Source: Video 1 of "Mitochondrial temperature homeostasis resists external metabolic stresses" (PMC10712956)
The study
The authors estimate the temperature of mitochondria in living mammalian and insect cell lines, using a fluorescent dye and a genetically encoded protein thermometer, and test how it responds to respiratory inhibitors and other metabolic stresses.

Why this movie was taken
Most measurements in the study average over many cells in a cuvette; this one looks at individual cells and organelles. Immortalised mouse embryonic fibroblasts (iMEF; the text indicates the control line iMEF(P)) were stained for 15 min with 100 nM Mito Thermo Yellow (MTY, shown in yellow), a dye targeted to mitochondria whose fluorescence falls as temperature rises. Brightness can also depend on how much dye is taken up and retained. Live laser scanning confocal imaging, 60x water-immersion objective, cells in PBS at 37°C; no drug is mentioned for this movie. Single panel, 1 frame per 10 s, about 5 min; the file repeats frames (about 31 distinct). Brightness and contrast were adjusted. No clock or scale bar is visible in the frames supplied.

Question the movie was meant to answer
How is the MTY signal distributed between and within cells, and does that distribution change over minutes?

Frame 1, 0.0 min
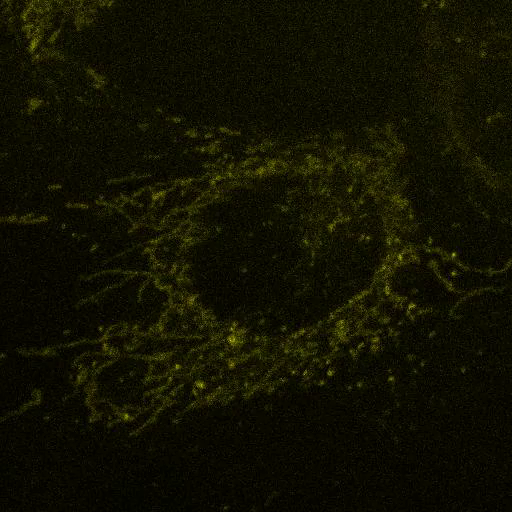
These fibroblasts are respiring at 37°C, and their mitochondria are the suspected heat source. In mitochondria generally, the respiratory chain pumps protons across the inner membrane, ATP synthase and leak let them back, and the energy not captured in ATP or used for transport is released as heat. MTY accumulates in these organelles and dims as they warm, so the experiment asks whether mitochondria differ in signal, and whether any difference persists over minutes. A dim mitochondrion could be warmer, or could simply hold less dye, perhaps because of a lower membrane potential.

The central cell keeps a well-formed mitochondrial network: tubules crowd around the unstained nucleus, and long, separate threads reach into the thin periphery, probably along microtubules. The network is not broadly fragmented, which argues against severe stress at the start. Signal is already uneven. Bright round bodies lie among dimmer tubules, mainly on one side of the nucleus; they may be compact mitochondria, tubules seen end-on, clusters, or dye held in another compartment such as lysosomes. Neighbours differ too: one has strongly stained mitochondria, while another shows only faint, diffuse signal with few spots, although the confocal plane may cut it at a different height.

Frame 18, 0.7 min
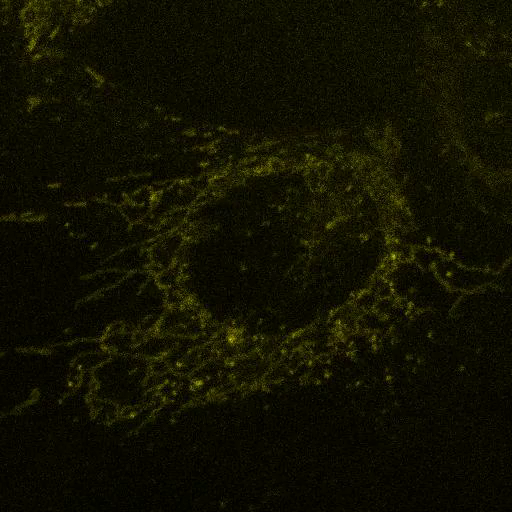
The mitochondrial network keeps its overall layout over these 40 s while individual tubules are remodelled. Threads on the side of the cell opposite the paired long mitochondrial threads bend and change angle, and the mitochondria bordering the small unstained gap beside the nucleus go from a smooth arc to a more kinked outline. Motor pulling and cytoskeletal movement probably drive this; I cannot identify a clear fission or fusion event.

The MTY pattern is steadier than the tubules' shape. The bright cluster against the nucleus persists, and the faint neighbour stays faint. One spot at the nuclear edge near the long threads brightens within the first 10 s or so and stays bright, which could mean cooling, more dye, or mitochondria bunching or moving into the focal plane. Heat spreads across a micrometre of water in microseconds, so lasting bright-dim contrasts would need sustained differences in heat output or strong thermal barriers; uneven dye loading or mitochondrial density is a simpler explanation.

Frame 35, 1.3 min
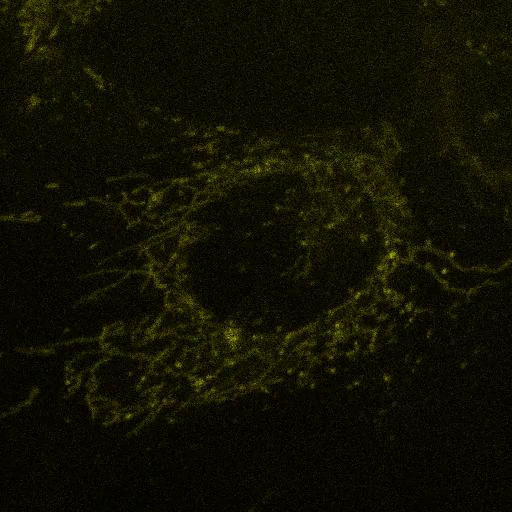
The mitochondria keep moving locally while the cell-scale MTY pattern holds. On the side opposite the paired long threads, the mesh beside the nucleus shifts its crossings, and a fine tubule overlying or underlying the nucleus becomes easier to trace, probably by sliding into the focal plane. Between the long threads, a bright body jumps toward the cell body within one 10 s interval at about 1.0 min, by roughly 4% of the nuclear length, and slips about halfway back by 1.3 min, while a bright spot on the neighbouring thread barely moves. A shift of the whole cell would move both, so this fits a short motor-driven run or a release from a tether, then a recoil.

The bright cluster against the nucleus persists, but its shape changes from moment to moment and looks grainy, more like several packed organelles than one uniform cold body. A round bright body farther out becomes less compact, plausibly through reorientation or a focus change rather than warming. The strongly and faintly stained neighbours keep their ranking, so nothing here suggests a cell-wide thermal or membrane-potential shift.

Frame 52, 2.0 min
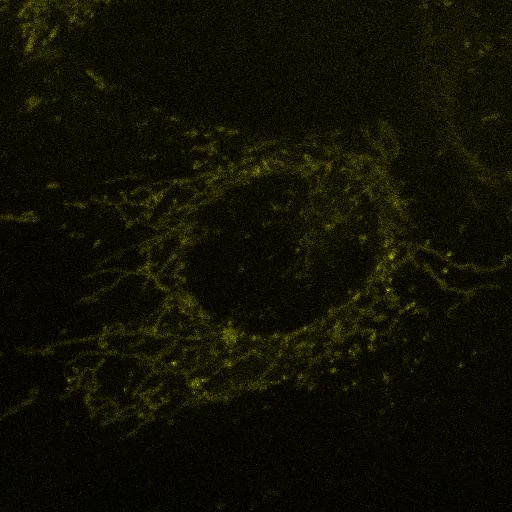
The mitochondrial network keeps rearranging locally, with no cell-wide change in MTY signal. At the cell margin opposite the paired long threads, one mitochondrial tubule has so far joined the looped marginal network to the long tubule running above it. By 2.0 min its signal thins at that junction. This may be the start of a separation, by fission or by loss of contact, or only a tilt out of focus. In the mesh beside the nucleus on the same side, a short hooked tubule ends up in line with the mitochondria at the nuclear edge, which could be contact, overlap or fusion; only matrix mixing would tell.

A second bright patch, farther from the nucleus than the persistent cluster, becomes more compact by about 1.7 min and stays bright. Its organelles probably bunched or turned, since its shape changed along with its signal; local cooling cannot be excluded. In the faint neighbour, one short rod-shaped mitochondrion, already visible at the start, straightens slightly, so that cell does have discrete stained mitochondria. Its overall signal stays low, still consistent with less dye, a different optical section or warmer mitochondria.

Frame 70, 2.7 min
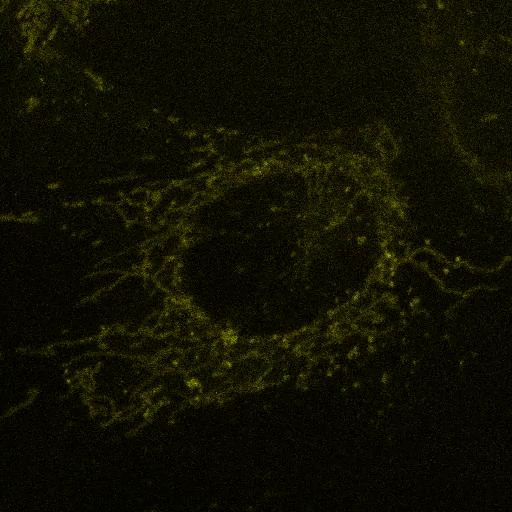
The marginal mitochondrial network loses a connection. The tubule that thinned at its junction with the long tubule above now shows a clear gap, first distinct at about 2.2 min and wider by 2.7 min, and its free end draws back toward the margin while the loops below crowd together. The orderly retraction fits a tubule released from tension, so real separation is likely, but fission cannot be told from two touching mitochondria letting go.

Over or under the nucleus, an oblique tubule with a compact bright end becomes an evenly stained rod with a thin, curved extension by 2.7 min. A tubule tilting into the focal plane would do this without any temperature change.

One of the two long threads becomes more sharply bowed, and the bright spot on it shifts away from the nucleus, perhaps carried by the bending thread rather than by its own motor transport. The perinuclear cluster and the second bright patch persist, while the spot at the nuclear edge near the threads is slightly weaker by 2.7 min, possibly through defocus, dye loss or warming. The neighbours keep their ranking.

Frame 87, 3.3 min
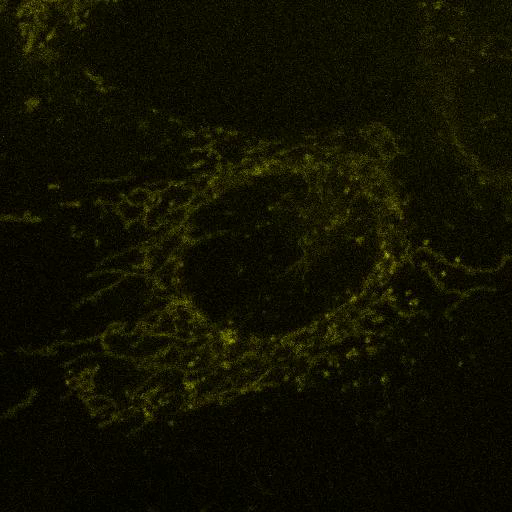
Mitochondria are extending or sliding into the optical section across the nucleus, while the cell-scale MTY pattern holds. From the nuclear edge opposite the long threads, a fine tubule appears by about 3.0 min and is clearer by 3.3 min, running over or under the nucleus. Its gradual appearance fits growth along a microtubule or tilting into focus; one plane cannot separate these. Deeper over the nucleus, the oblique arm of a faint forked thread brightens; this could be a true branch or two tubules crossing.

In the periphery, on the same side as the fine tubule, the separated tubule's gap does not close, and its stub draws into a denser mass with the marginal loops. Beside it, a mitochondrial arch shows a free, hooked end by about 3.0 min, so bending or sliding probably continues there.

The perinuclear cluster stays bright, but the second patch loosens and weakens as it changes shape, as expected if its organelles spread apart. The spot at the nuclear edge near the threads is weakest at about 3.2 min and has partly recovered by 3.3 min, so its dimming was reversible, which makes dye loss a less likely cause. The neighbours keep their ranking.

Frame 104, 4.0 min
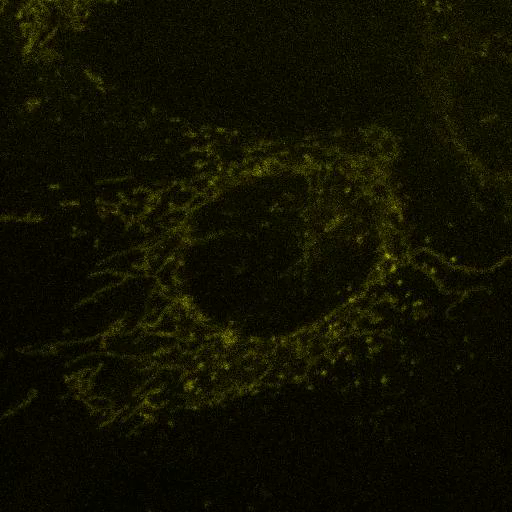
A round mitochondrion or other stained body makes a second inward run. The body between the long threads, nearly still since about 1.3 min, moves toward the cell body between about 3.2 and 3.6 min, by roughly 7% of the nuclear length, and stops on the lower thread. The bright spot near the other thread moves much less, so the body probably travels on its own track rather than with the whole periphery.

Mitochondria overlying or underlying the nucleus keep their arrangement. Both arms of the forked thread remain, the oblique one fainter than at 3.3 min, which fits a small focus change. Nearby, a short rod sharpens by 3.6 min and then persists, probably after moving or tilting into focus, so its brightening need not mean cooling.

In the periphery opposite the long threads, the crowded mitochondria near the cell margin spread into a more open, angular mesh, and the loop beside them persists.

The perinuclear cluster stays put but becomes somewhat dimmer and more diffuse, consistent with its organelles loosening or defocusing, though warming is not excluded. The neighbours keep their ranking, again favouring local rearrangement over a shared thermal shift.

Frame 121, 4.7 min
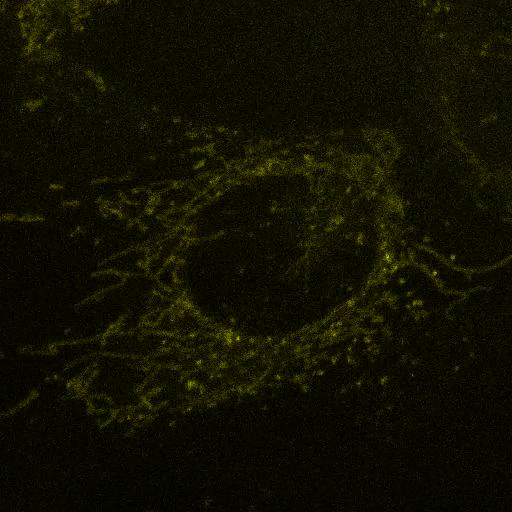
Mitochondria over or under the nucleus shift only slightly, and both arms of the forked thread stay traceable, with modest changes in relative brightness. A stable arrangement of this kind fits a true branch or two tubules lying across each other; the movie cannot choose between them. The nearby short rod becomes rounder by 4.5 min, perhaps by turning end-on. The fine tubule from the nuclear edge persists, so it was not a passing flicker.

At the peripheral margin, the angular mesh draws into a compact knot beside a small curl, probably through bending and sliding. The tubule that separated there has not rejoined the long tubule above.

The core of the perinuclear cluster keeps fading as its signal spreads, and a small bright body resolves beside it at 4.5 min and is brightest at 4.7 min. That strengthens the packed-organelle reading, although the body could also have come from another focal plane. Through nearly five minutes the neighbours keep their MTY ranking: local signal follows geometry, while the lasting cell-to-cell difference could reflect dye loading, membrane potential, focal height or temperature, which this movie cannot separate.

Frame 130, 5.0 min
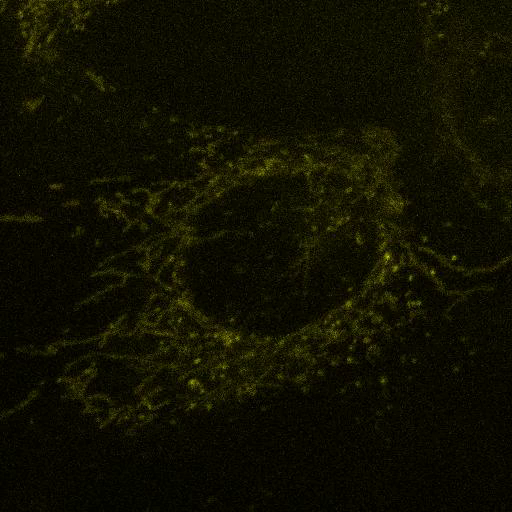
Stained bodies near the long threads now move in both directions over the movie. A round body that left the nuclear-edge mitochondria at about 3.7 min crept outward and moves faster from 4.7 to 5.0 min, toward the periphery, while the body that ran inward earlier stays on the lower thread. Opposite travel in one small region fits transport by different motors, probably along microtubules, better than drift of the cell.

The fine tubule from the nuclear edge can be followed slightly farther inward by 5.0 min, through extension, sliding or tilting into focus. The forked thread keeps both arms. The small body beside the perinuclear cluster dims after 4.7 min but remains visible, so it is probably a separate organelle that moved partly out of focus. The second patch now looks like a rounded body, and the peripheral knot loosens again. The spot at the nuclear edge near the long threads stays bright.

Over five minutes, the differences between cells outlast the local remodelling. No cell-wide MTY shift larger than about 6% is evident, which suggests steady conditions but does not convert the brightness differences into temperatures.

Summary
Respiring mitochondria release as heat the energy they do not capture in ATP or use for transport. MTY enters these organelles and dims as they warm, but its brightness also depends on dye loading, organelle density and focal position. At 0.0 min the central fibroblast has a tubular network around its nucleus, long peripheral threads, and round bright bodies mostly on one side. Local remodelling continues throughout. The mesh opposite the long threads shifts by 1.3 min, and one thread is more bowed by 2.7 min. At the margin, a tubule thins at its junction with a long neighbour at 2.0 min, shows a clear gap from about 2.2 min and does not rejoin; this is the best candidate for a separation, though fission cannot be told from loss of contact. The marginal network then crowds, spreads and compacts between 2.7 and 4.7 min. A fine tubule crosses the nucleus from about 3.0 min. Round bodies near the long threads move inward and outward. The core of the perinuclear cluster loses about 30% of its signal, but a wider area around it only about 10%, so spreading or defocus explains most of that. The neighbours keep their MTY ranking to 5.0 min.

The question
Partly. MTY signal is uneven between cells: above background, the bright mitochondria of the strongly stained neighbour give about twice the signal of the brightest parts of the faint one, from start to end. It is also uneven within the central cell, where the perinuclear cluster and round bodies outshine most tubules. From start to end, no cell's overall signal changes by more than about 6%, while local signal changes, often along with organelle shape. The spot at the nuclear edge near the long threads, for example, brightens, weakens to about 3.2 min and is bright at 5.0 min. MTY loses about 2.7% per °C in water (PMC5784886), so slow cell-wide changes of a degree or two could be hidden, and the adjusted contrast adds doubt. MTY loading also depends on membrane potential (PMC9497063). The movie does not show that the differences are thermal.

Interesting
1. Round bright bodies concentrate on one side of the nucleus, while threads dominate the opposite periphery. They may be compact mitochondria or dye in lysosomes. The asymmetry is fairly sure, the identity unsure. Test with matrix-targeted fluorescent protein, LysoTracker and z-stacks.

2. Near the long threads, one bright body moves toward the nucleus in two runs, at about 1.0 min and 3.2–3.6 min, and another leaves the nuclear edge at about 3.7 min and heads outward. This is probably two-way motor transport; the movements are fairly sure, the motors a guess. Test with faster imaging, microtubule labelling and dynein or kinesin inhibition.

3. Tubules lie across the nucleus: a fine one remains traceable from 3.0 to 5.0 min and a forked one keeps both arms. They may pass over or under it, or occupy a nuclear groove, perhaps bringing mitochondria close to the envelope. Their presence in the optical section is fairly sure; a groove is a guess. Test with z-stacks and a nuclear-envelope marker.

